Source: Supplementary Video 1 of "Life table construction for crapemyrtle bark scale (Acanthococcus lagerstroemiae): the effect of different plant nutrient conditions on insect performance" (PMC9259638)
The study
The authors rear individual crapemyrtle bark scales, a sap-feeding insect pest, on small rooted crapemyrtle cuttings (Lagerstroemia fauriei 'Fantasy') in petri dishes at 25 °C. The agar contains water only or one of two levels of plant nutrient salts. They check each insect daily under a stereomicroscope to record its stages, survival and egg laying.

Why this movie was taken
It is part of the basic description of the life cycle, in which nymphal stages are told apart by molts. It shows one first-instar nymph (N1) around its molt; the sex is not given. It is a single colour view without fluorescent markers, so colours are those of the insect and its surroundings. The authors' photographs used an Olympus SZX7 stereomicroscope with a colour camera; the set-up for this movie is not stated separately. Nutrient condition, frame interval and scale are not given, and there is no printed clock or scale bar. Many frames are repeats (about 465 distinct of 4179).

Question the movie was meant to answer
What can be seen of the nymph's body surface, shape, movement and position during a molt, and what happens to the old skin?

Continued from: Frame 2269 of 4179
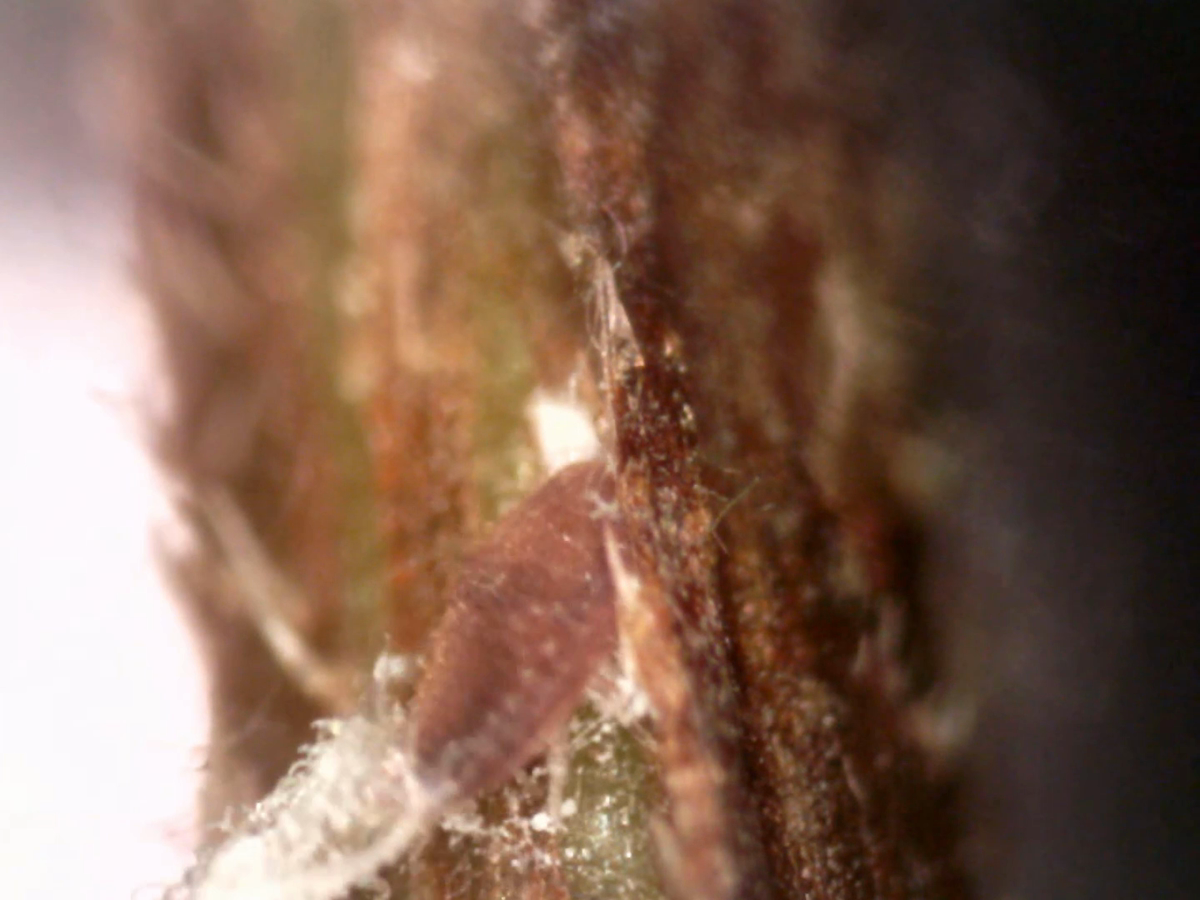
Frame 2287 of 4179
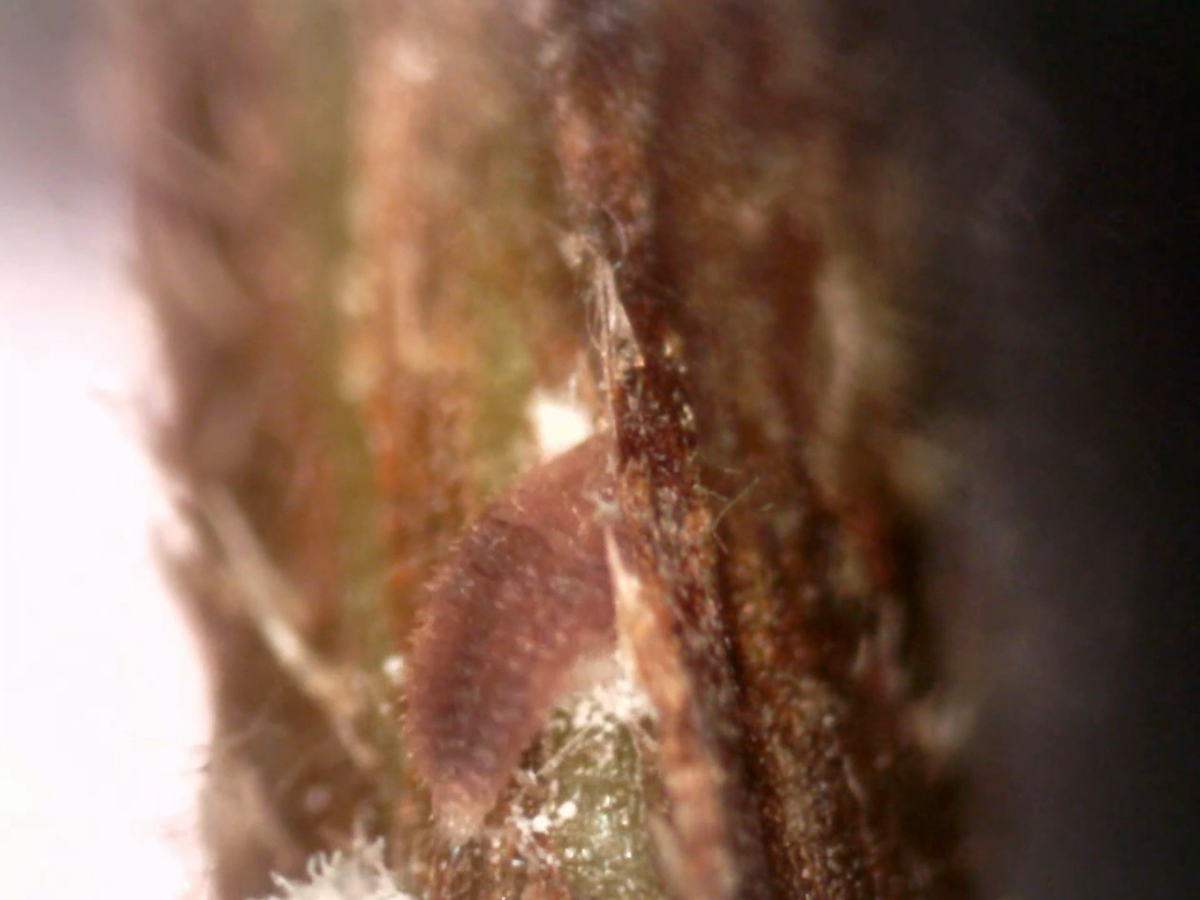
The nymph has apparently pulled the tip of its abdomen free, so the molt's last visible hold has given way. The body first curls back toward the ridge, carrying the skin with it. The skin blurs as it swings in front of the abdomen, probably lifted out of the focal plane, and covers the tip. It then drops away late and quickly, leaving a gap between its waxy setae and the exposed tip. The front end meanwhile works slightly farther forward under the ridge, so contraction of the body wall, perhaps with gripping legs, probably pulled the abdomen out as it bent. A thin strand could still escape notice.

The bared abdomen tapers to a narrow, pale end, probably the anal lobes typical of this family, though a scrap of old cuticle is possible. The pale connection at frame 2269 may partly have been this tip. Short setae now fringe the margin and stand in segmental rows down to the rear, without the old skin's thick wax. This is presumably the second instar.

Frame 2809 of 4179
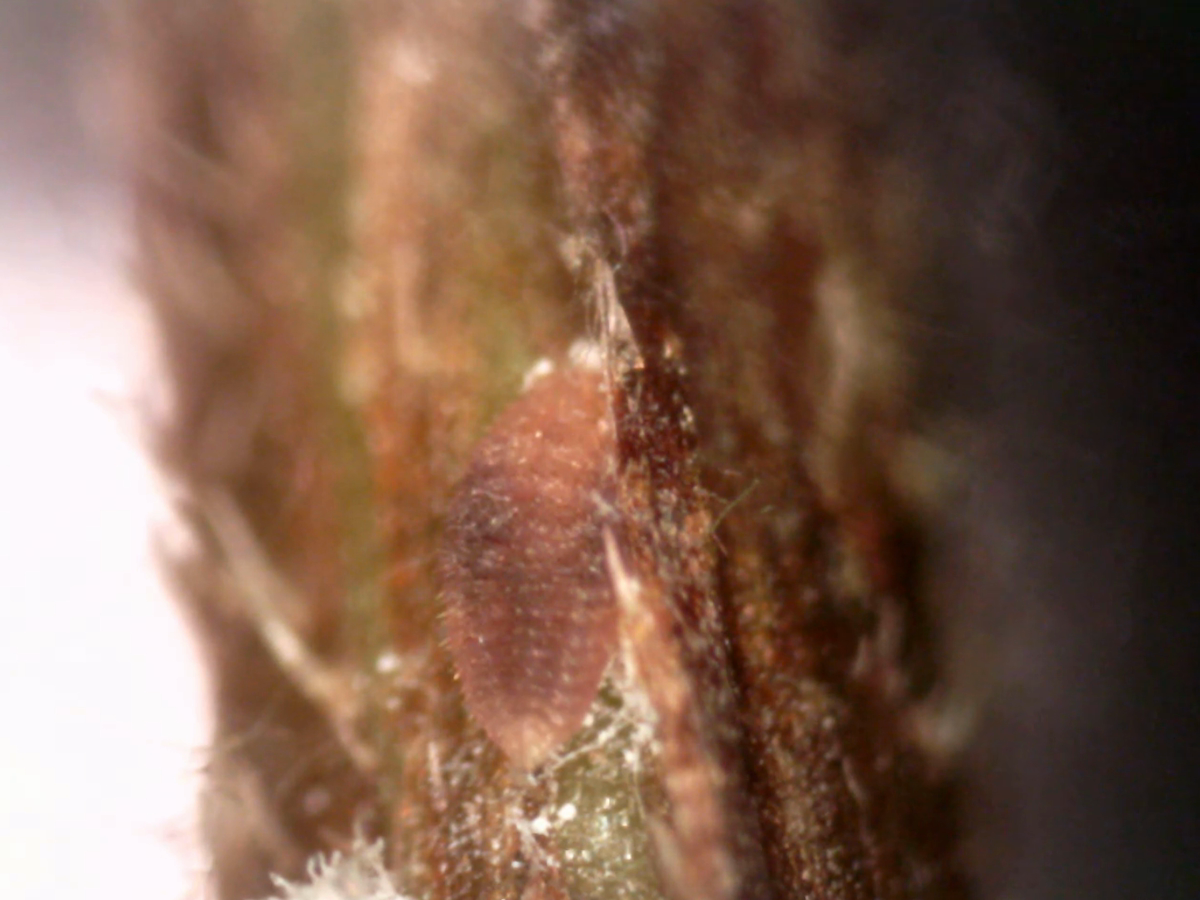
The newly molted nymph leaves its old skin behind, creeps forward along the crevice, keeps flexing for a while and only then settles. Within about 20 frames it straightens and advances until its head lies over the white pad. The old skin's waxy tufts stay in place behind it, confirming the separation inferred at frame 2287. Legs probably drive this move, helped by body-wall contractions; one pale leg shows briefly beside the outer flank. The small white beads at the head margin are probably wax specks carried there, since similar beads sat on the front at frame 2233.

The abdomen then repeatedly shortens, blurs as if lifted off the bark, and comes down again, with one clear swing away from the ridge around frame 2400. This activity fades by about frame 2600, after which the nymph stays nearly still. The body is now a broad, flattened oval with orderly segmental rows of short setae, so the earlier narrowness was largely bending and rolling. Stillness probably lets the soft cuticle firm up; feeding could also have resumed, but the mouthparts are hidden. No thick wax coat has visibly formed on the new setae. The purplish middle may show internal tissue through thin cuticle.

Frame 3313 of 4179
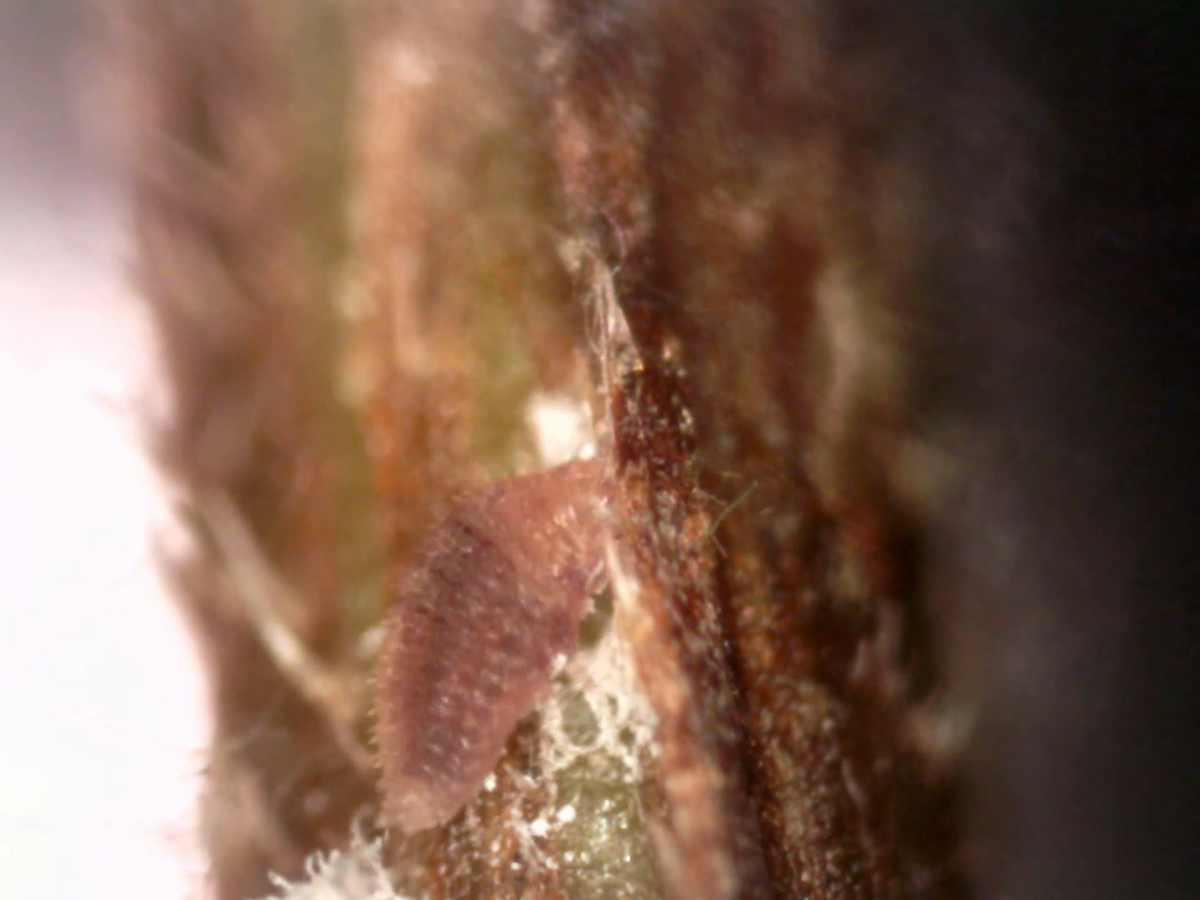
The newly molted nymph rests, then squeezes its abdomen repeatedly and backs partly out of the crevice, so the earlier settling was only a pause. It stays nearly still until about frame 3110. The abdomen then shortens sharply, lifting out of focus, with segments folded and dark contents gathered in the mid-body. As it lengthens and narrows again, a dark midline band extends toward the tip. At least two more shortenings follow, each with re-lengthening. The moving band supports internal tissue seen through thin cuticle, probably gut and fat body displaced as body-wall muscles squeeze the blood-filled cavity.

From about frame 3240 the abdomen swings away from the ridge, and only near the end does the head retreat, quickly, leaving the front bent sharply toward the ridge. Hidden legs probably help. The nymph may be testing its grip or seeking a better feeding position; such a retreat makes settled feeding during the pause less likely, though the mouthparts stay hidden.

The white pad reappears compact where the head had been, so the head had merely covered it. The old skin's tufts do not move, and the new setae still lack thick wax.

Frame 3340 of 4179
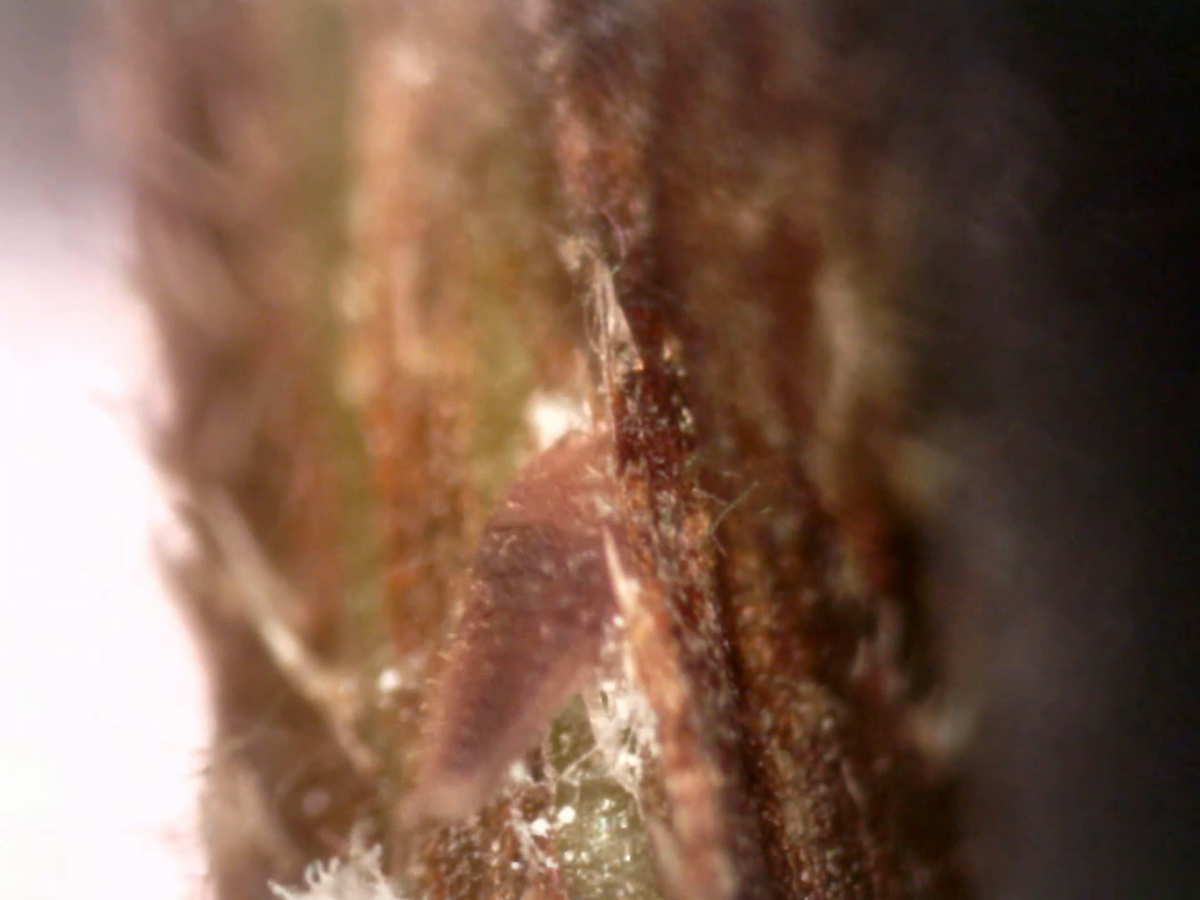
The nymph reverses its retreat: it pushes its head back up the crevice and draws its abdomen in behind it, so the backing out at frame 3313 looks like repositioning rather than leaving the site. The head moves first and quickly, closing on the white pad and covering its lower edge. The sharp bend behind it opens out, and the flank closes the gap beside the ridge. After a near pause, the abdomen swings toward the ridge and looks narrower.

Hidden legs probably pull the front forward while body-wall muscles on the ridge-facing side shorten to bring the rear into line. A dark cross-fold sharpens behind the paler front as the head advances, probably soft cuticle buckling between segments that move out of step. The dark contents stay behind this fold, which suggests gut or fat body held mainly in the rear body. The abdomen blurs at the end, probably lifted off the bark, so some of its narrowing may be tilt or rolling. The old skin's tufts do not move.

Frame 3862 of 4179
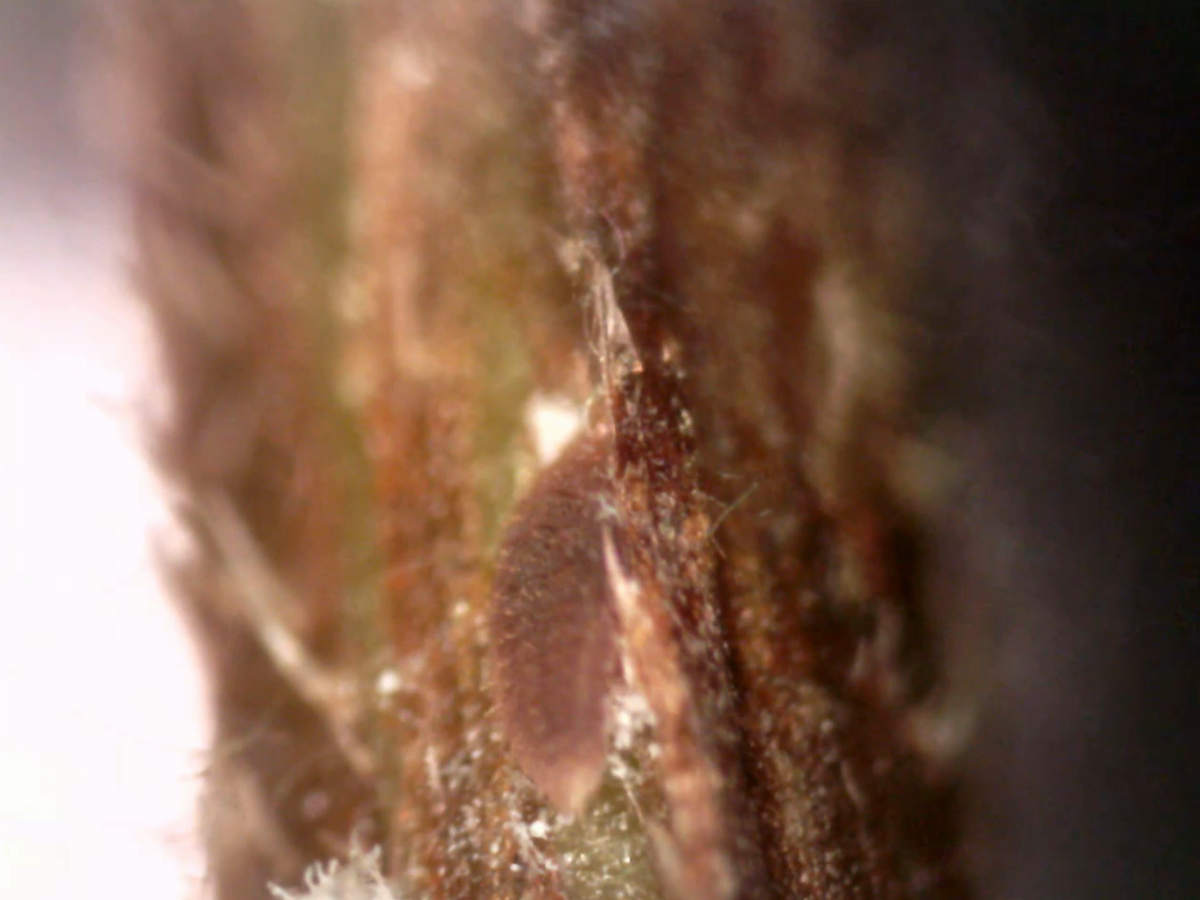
The nymph finishes tucking itself back into the crevice and then rests, so the retreat at frame 3313 again looks like repositioning, not departure. The abdomen first swings quickly in line with the ridge, covering part of the waxy gap. It then curls toward the ridge and shortens several times, re-lengthening between strokes, before the body settles as a plump oval by about frame 3590. Afterwards posture and outline barely change. The white pad stays exposed, so the head rests a little farther back than it did before the retreat.

The dark cross-fold flattens and the paler front darkens early, around frames 3430 to 3470, while the body is still going in and out of these strokes. Relaxing muscles at the front could let blood and internal tissue spread forward again, which supports a temporary squeeze at frame 3340, although a roll of the body could also change the shade. Short setae remain in orderly rows without a visible thick wax coat.

The crevice probably offers shelter and grip while the cuticle hardens. The nymph may be inserting its stylets, but the hidden mouthparts and the earlier false settling leave feeding unproven. The old skin's tufts stay detached behind it, neither moved nor visibly eaten.

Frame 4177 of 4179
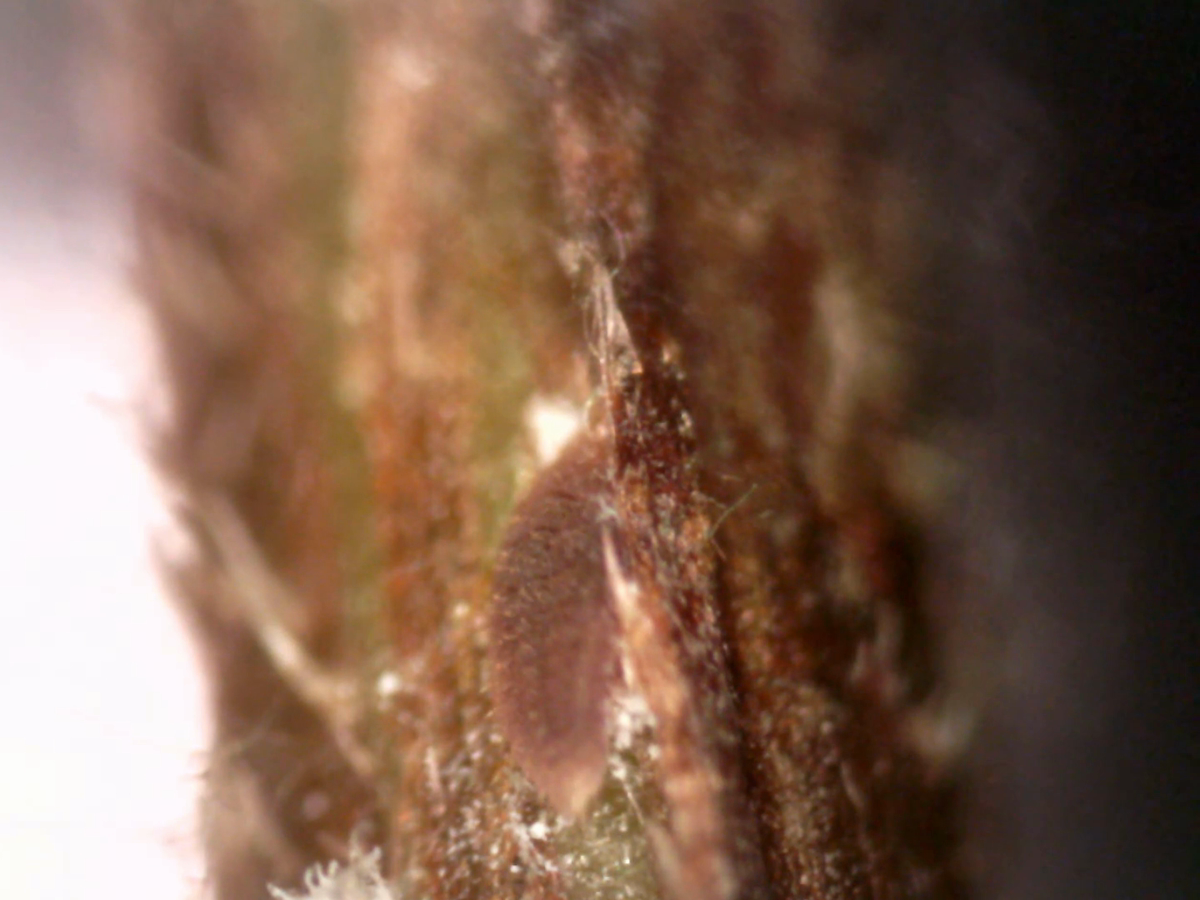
The newly molted nymph stays at rest, tucked head-first along the bark ridge, with no visible change in posture, outline or body contents through the end of the movie. Its head, pale abdominal tip and rows of short setae all hold their places, and the rocking and squeezing seen earlier do not return. This supports the reading at frame 3862 that repositioning has ended for now. Because many frames are repeats and there is no clock, the rest could still be brief in real time.

Stillness probably lets the new cuticle firm up, but no darkening or thick wax coat appears, so hardening and wax secretion cannot be followed here. Stylet insertion could also be under way, hidden beneath the body.

The old skin's waxy tufts remain detached behind the abdomen. The nymph has therefore discarded its first-instar skin rearward and stayed close to its original site, without visibly eating the skin or wearing it.

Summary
A first-instar scale outgrows its cuticle, so it must secrete a new one beneath and escape the old. Times are frame numbers, because there is no clock and many frames repeat. The nymph began lodged in a bark crevice, covered in wax-coated setae (frame 1). From about 300 to 955 it rocked repeatedly and, from about 640, backed along the crevice with its skin still in place, uncovering a pad that is probably wax; it may have been freeing its stylets. After a quiet spell (about 1010–1200), a smooth front bulged beyond the foremost old setae (1245–1387). With this end wedged, the body lengthened out of the skin in bursts (1459–2197), new legs were drawn from the old ones, and the skin emptied into a pale sleeve. Muscle contraction raising blood pressure probably drove this. The nymph briefly lost its anchorage at 2233, re-anchored by 2269, and apparently freed its abdomen's tip at 2287. It then crept forward and flexed until about 2600, rested, backed partly out (3313), returned and rested from about 3590 to the end (4177). It is presumably a second instar. Hormones, cuticle detachment and feeding were not visible.

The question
The movie answers this clearly for the outer surface and movement, but only partly for mechanism. The body changes from heavily waxed and spiny (frame 1) to bare-looking, with rows of short setae and no visible thick wax (2287, 4177). It bends, narrows and arches while emerging, then becomes a plump oval. The front stays near the crevice for most of the molt while the body swings; afterwards the nymph settles close to its original site. The old skin, with its leg cuticle apparently still attached, slides rearward as a sleeve (1387–2197), crumples, separates at 2287 and remains behind, neither visibly eaten nor worn. The split's edge, the mouthparts, how much the new legs pull and the real duration are not resolved.

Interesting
First, the crevice may serve as a molting anchor. Extrusion progressed while the front was wedged, and the nymph re-anchored after losing its hold. I am moderately confident; legs or wax adhesion could contribute, since a new leg reached the bark ridge by about 1716–1744. Comparing molting time and success on smooth and grooved stems, with side-view filming, would test this.

Second, molting appears to strip most of the wax coat, leaving newly exposed setae without visible thick wax. This could open a brief window of water loss or insecticide sensitivity. The loss is well supported, the vulnerability speculative. Timed electron microscopy, water-loss measurements and contact-insecticide assays before and after molting would test it.

Third, the nymph rocked and backed off before its skin opened, and backed out and returned again after molting. The first may be stylet withdrawal, as a companion film captioned as stylet retraction also shows an insect shifting and backing off a white patch; the second may be choosing where to insert stylets. Nymphs of this species are reported to disperse for one to two days after each molt before becoming sessile [PMC5198226], so the final rest need not be permanent. Confidence is low, because loosening the cuticle, grip adjustment or disturbance by light could look the same. Electrical penetration recording, already used on this species [PMC9224517], or stem sections showing stylet tracks, plus filming under dimmer light, would help.

